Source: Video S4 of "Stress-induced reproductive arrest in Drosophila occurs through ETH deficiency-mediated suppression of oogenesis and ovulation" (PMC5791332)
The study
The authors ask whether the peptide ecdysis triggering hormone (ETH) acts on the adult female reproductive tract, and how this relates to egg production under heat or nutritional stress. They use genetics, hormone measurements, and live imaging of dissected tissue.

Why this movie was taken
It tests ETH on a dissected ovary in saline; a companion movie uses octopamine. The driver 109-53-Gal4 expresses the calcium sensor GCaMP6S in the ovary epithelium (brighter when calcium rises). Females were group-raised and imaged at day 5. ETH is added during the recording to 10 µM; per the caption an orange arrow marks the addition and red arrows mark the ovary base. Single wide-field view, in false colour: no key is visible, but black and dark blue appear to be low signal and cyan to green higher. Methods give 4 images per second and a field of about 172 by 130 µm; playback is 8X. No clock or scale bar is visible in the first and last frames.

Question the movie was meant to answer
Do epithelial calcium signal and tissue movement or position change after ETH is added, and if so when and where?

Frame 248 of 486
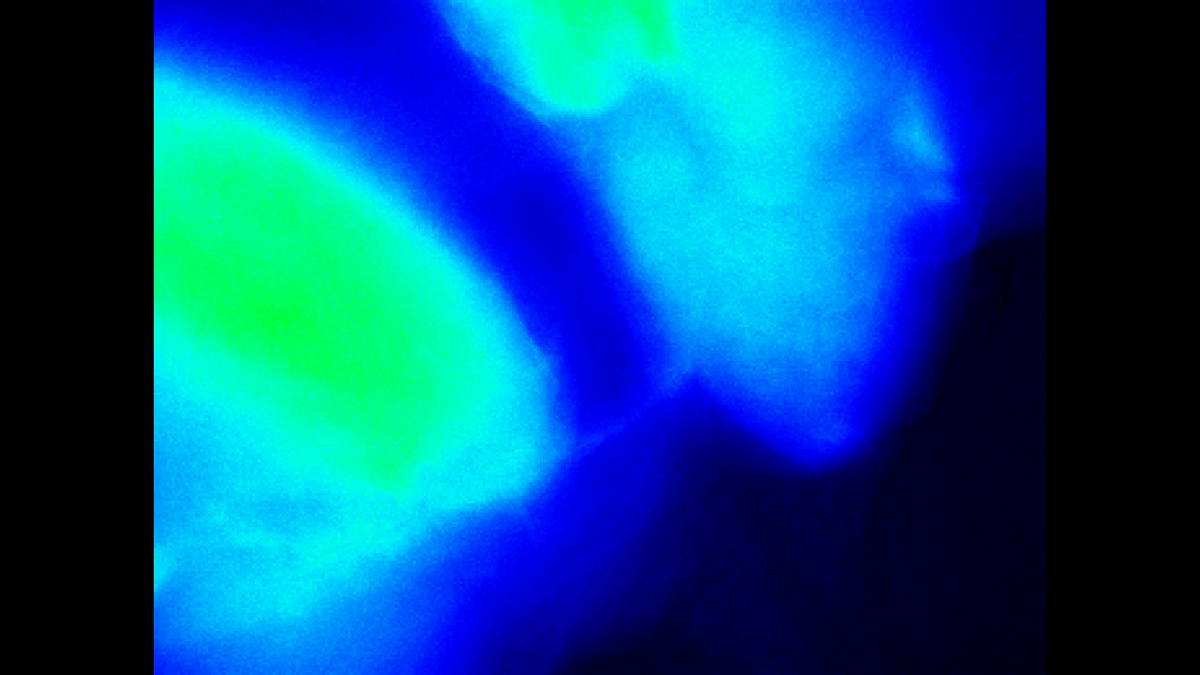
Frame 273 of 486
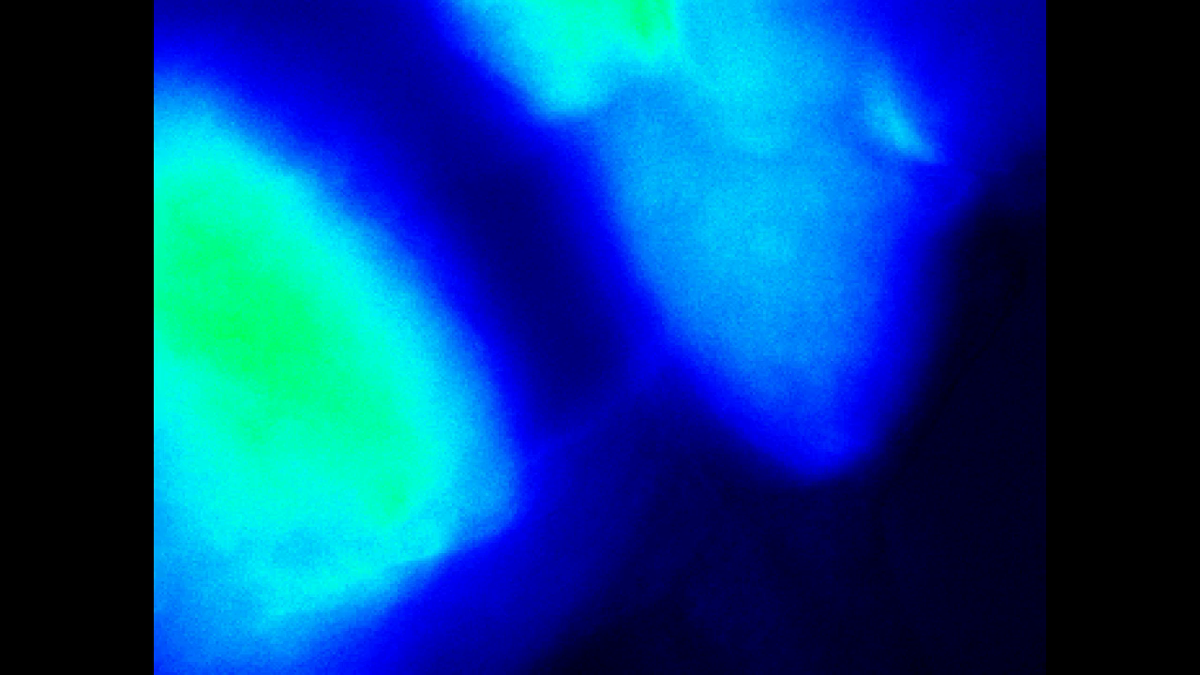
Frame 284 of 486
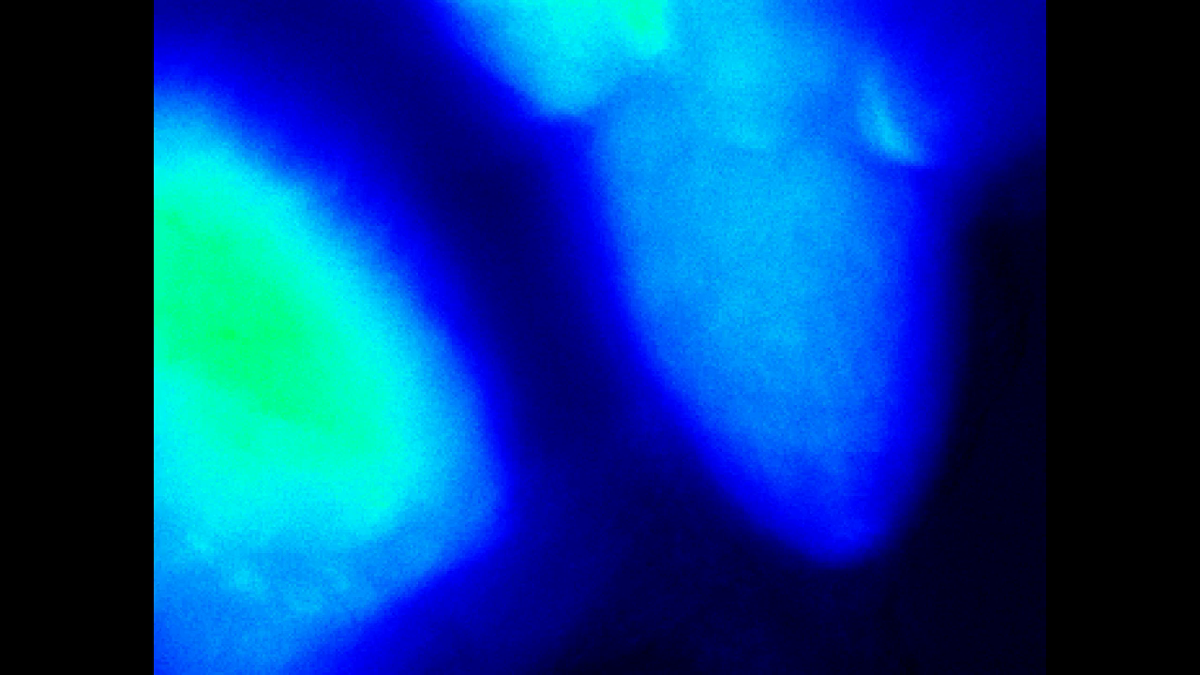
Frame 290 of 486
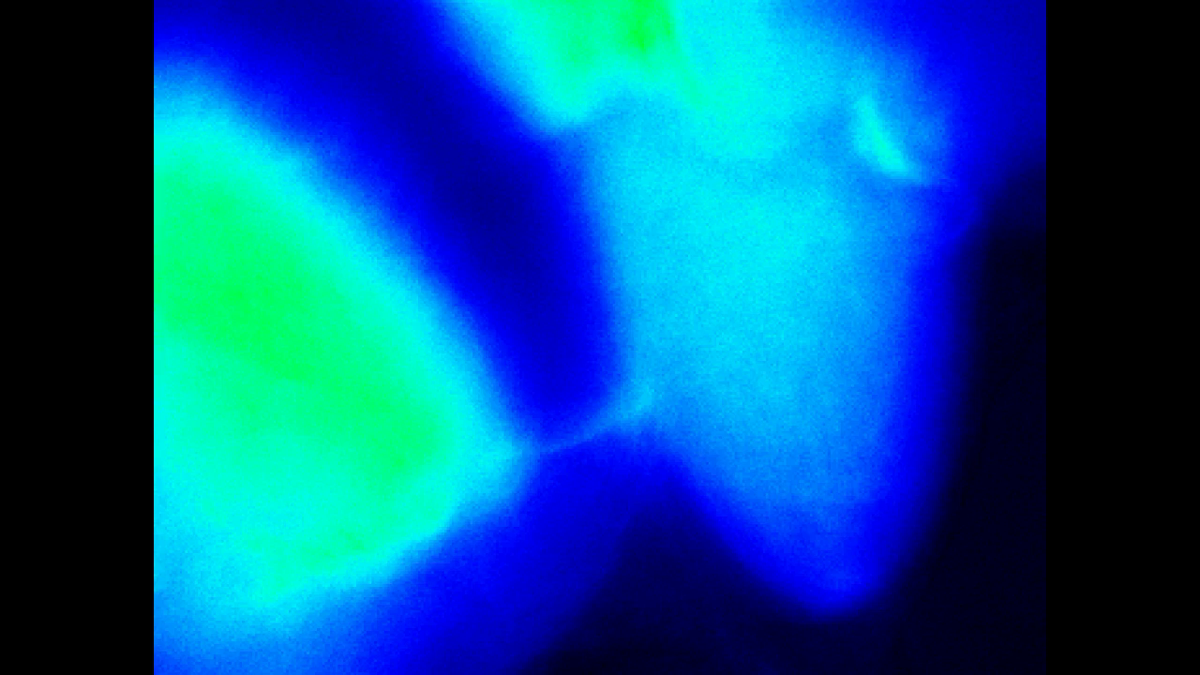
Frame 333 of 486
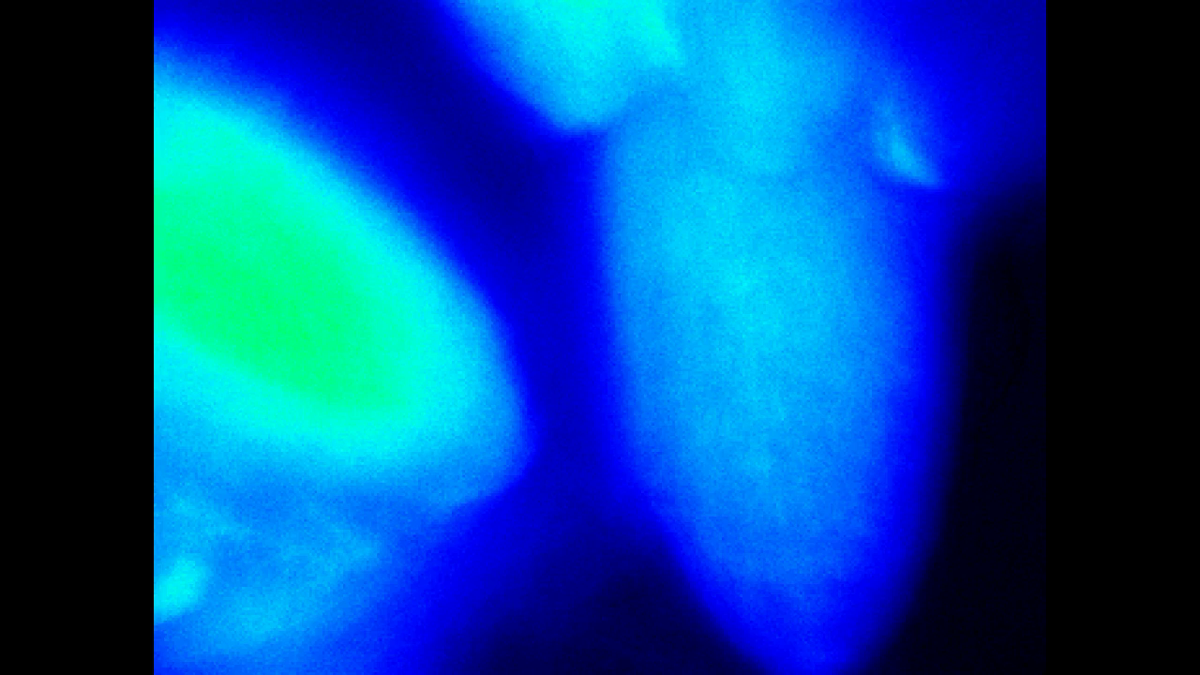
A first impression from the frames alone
The strand's attachment stays put while the lobe slides past it, suggesting an inner body inside a separate outer layer. Seen: when the notch and strand return in each bout, they appear at nearly the same place, yet far more of the lobe lies beyond them. By rough contact-sheet reading, the notch-to-tip distance roughly doubles from frame 248 to 290. From frame 430 to 457 a small bright speck inside the lobe goes from the far side of the notch to well past it, a relative slide of roughly 20-25 µm in about 7 s. Established: fly ovarioles lie in their own muscle sheath within an outer peritoneal sheath. Inference: the strand is probably anchored to an outer layer, and the egg chamber or ovariole glides under it. Pulls across the cleft and the lobe's advance would then be two mechanically separate outputs, which the notes only suspected.

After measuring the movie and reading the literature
Egg slides past a nearly stationary sheath strand
In one fly ovary treated with the hormone ETH, an egg-like body at the ovary base advances by a third of the field or more while a bright strand meeting its side moves far less, as expected if an egg is pushed through a looser outer layer, although the layers themselves are not labelled.

After ETH is added, a tapering, textured body pushes out from the base of one ovary lobe, and a bright strand spans the cleft to its neighbour whenever the tissue flashes. The first reader proposed that the strand's foot stays put while the body slides past, that the body sits inside a separate layer, and that cross-cleft pulling and expulsion are mechanically separate.

Two things should be said first. Nothing labels muscle or membrane and there is no depth, so layer identity and attachment cannot be tested. And the one further test that was possible, whether a faint line outside the body's margin stays still while the body moves, was inconclusive: one segment matched best with near-lobe motion, the other with none at the limit of its search.

The slide itself is real. Surface spots move together by 109-117 px between frames 430 and 460 and by 161-165 px between 277 and 297, against -2.5 px over 150 frames before ETH. In 3 of 3 testable bouts the strand moves much less than the body: slopes 0.05, 0.24 and 0.18, with all intervals excluding 1. Over 248-459 the strand changes by +11 px and the body by about 296. The speck passes the notch as described. Kymographs show translation from under a near-stationary seam. But 'stays put' is too strong: across 275-298 the notch follows 42% of the body's motion.

The best explanation (about 70%) is an egg-bearing body slipping past less mobile surrounding tissue during ovulation. In the octopamine movie an arc across the cleft likewise changes little while a lobe tip advances, though there only the tip could be followed. The chief rival is a strand in another focal plane.

Separate outputs are not shown. Body steps follow brightening clearly in 1 of 3 bouts (440-461, rho 0.81), weakly in another and not in the first; a similar correlation when the body barely moves suggests focus or motion may contribute. In 281-288 the body advances fast with the strand dark, one event that carry-over could explain.

The source paper says basal contractions move oocytes into the oviduct and cites this movie; its figures give fluorescence, contraction counts and end-point positions. Middleton and colleagues described nested sheaths, independent ovariole motion and burst-linked egg exit. What remains new is a measured slip ratio in one ovary. Micrometre distances are uncertain because the movie's sampling does not match the stated pixel size.

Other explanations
1. The strand lies in another focal plane and only crosses the lobe's outline (about 20%). For: single wide-field view; no static outer line was demonstrated. Against: the margin is drawn in at the junction in bright frames and the notch is partly dragged, node slope 0.42 over 275-298.
2. A different fold or strand lights up in each bout (about 12%). For: it is invisible between bouts, and is a simple line in 258-297 but a forked patch in 448-450. Against: within 440-461 it is seen in 17 frames near the same place while the lobe advances 91 px, so slip exists within a bout.
3. The strand is fixed to the lobe's surface and the lobe stretches (about 5%). Against: templates on both sides of the notch level move together; kymograph streaks stay parallel.
4. Drift, splice or scaling (under 3%). Against: pre-ETH motion -2.5 px, no duplicate frames, other structures move far less. The 177-186 brightness step is the addition artefact and shows no motion.
5. The speck is debris in another layer (under 5%): it moves with the surrounding texture.

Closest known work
Nearest: PMC1526757 (Middleton et al. 2006, opened). Each ovariole has its own contractile epithelial sheath within an open-mesh peritoneal sheath and 'moves independently within the peritoneal sheath'; sheath contractions are largest at the base; in a few flies eggs were seen leaving, with progress correlated with bursts. Same: nested layers, independent motion, burst-linked exit. What is left as new: a measured displacement ratio between an egg-like body and a basal strand, in one ETH-treated ovary.
PMC4335033 (opened): a selected follicle protrudes into the lateral oviduct while follicle cells are pushed anteriorly; fixed tissue, and the inner follicle-cell layer rather than the muscle sheath.
PMC10917510 (opened): oviduct contractions scored by the distance between ovaries closing; no egg slip.
PMC4608792 (opening only): follicle rupture.

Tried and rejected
Template tracking of the strand's end locked onto lobe texture and travelled with it; replaced by ridge detection in the cleft. The seam template lost its target (NCC 0.55), so the kymograph was used. A cleft-top threshold in the OA movie ran into the box edge and was dropped for an arc ridge. The bout 414-431 fit is uninformative (strand slope -0.91 [-2.31, 3.75]). Frames 367-373 were not used because the lobe moves back 16 px. The sharp outer line in a time average was first read as a static sheet; direct matching did not confirm it, so it is withdrawn as evidence. Control patches are not rigid: below-left tissue moved -65 px over 248-290 and +35 px over 430-460, and the crescent 43 px over 430-460.

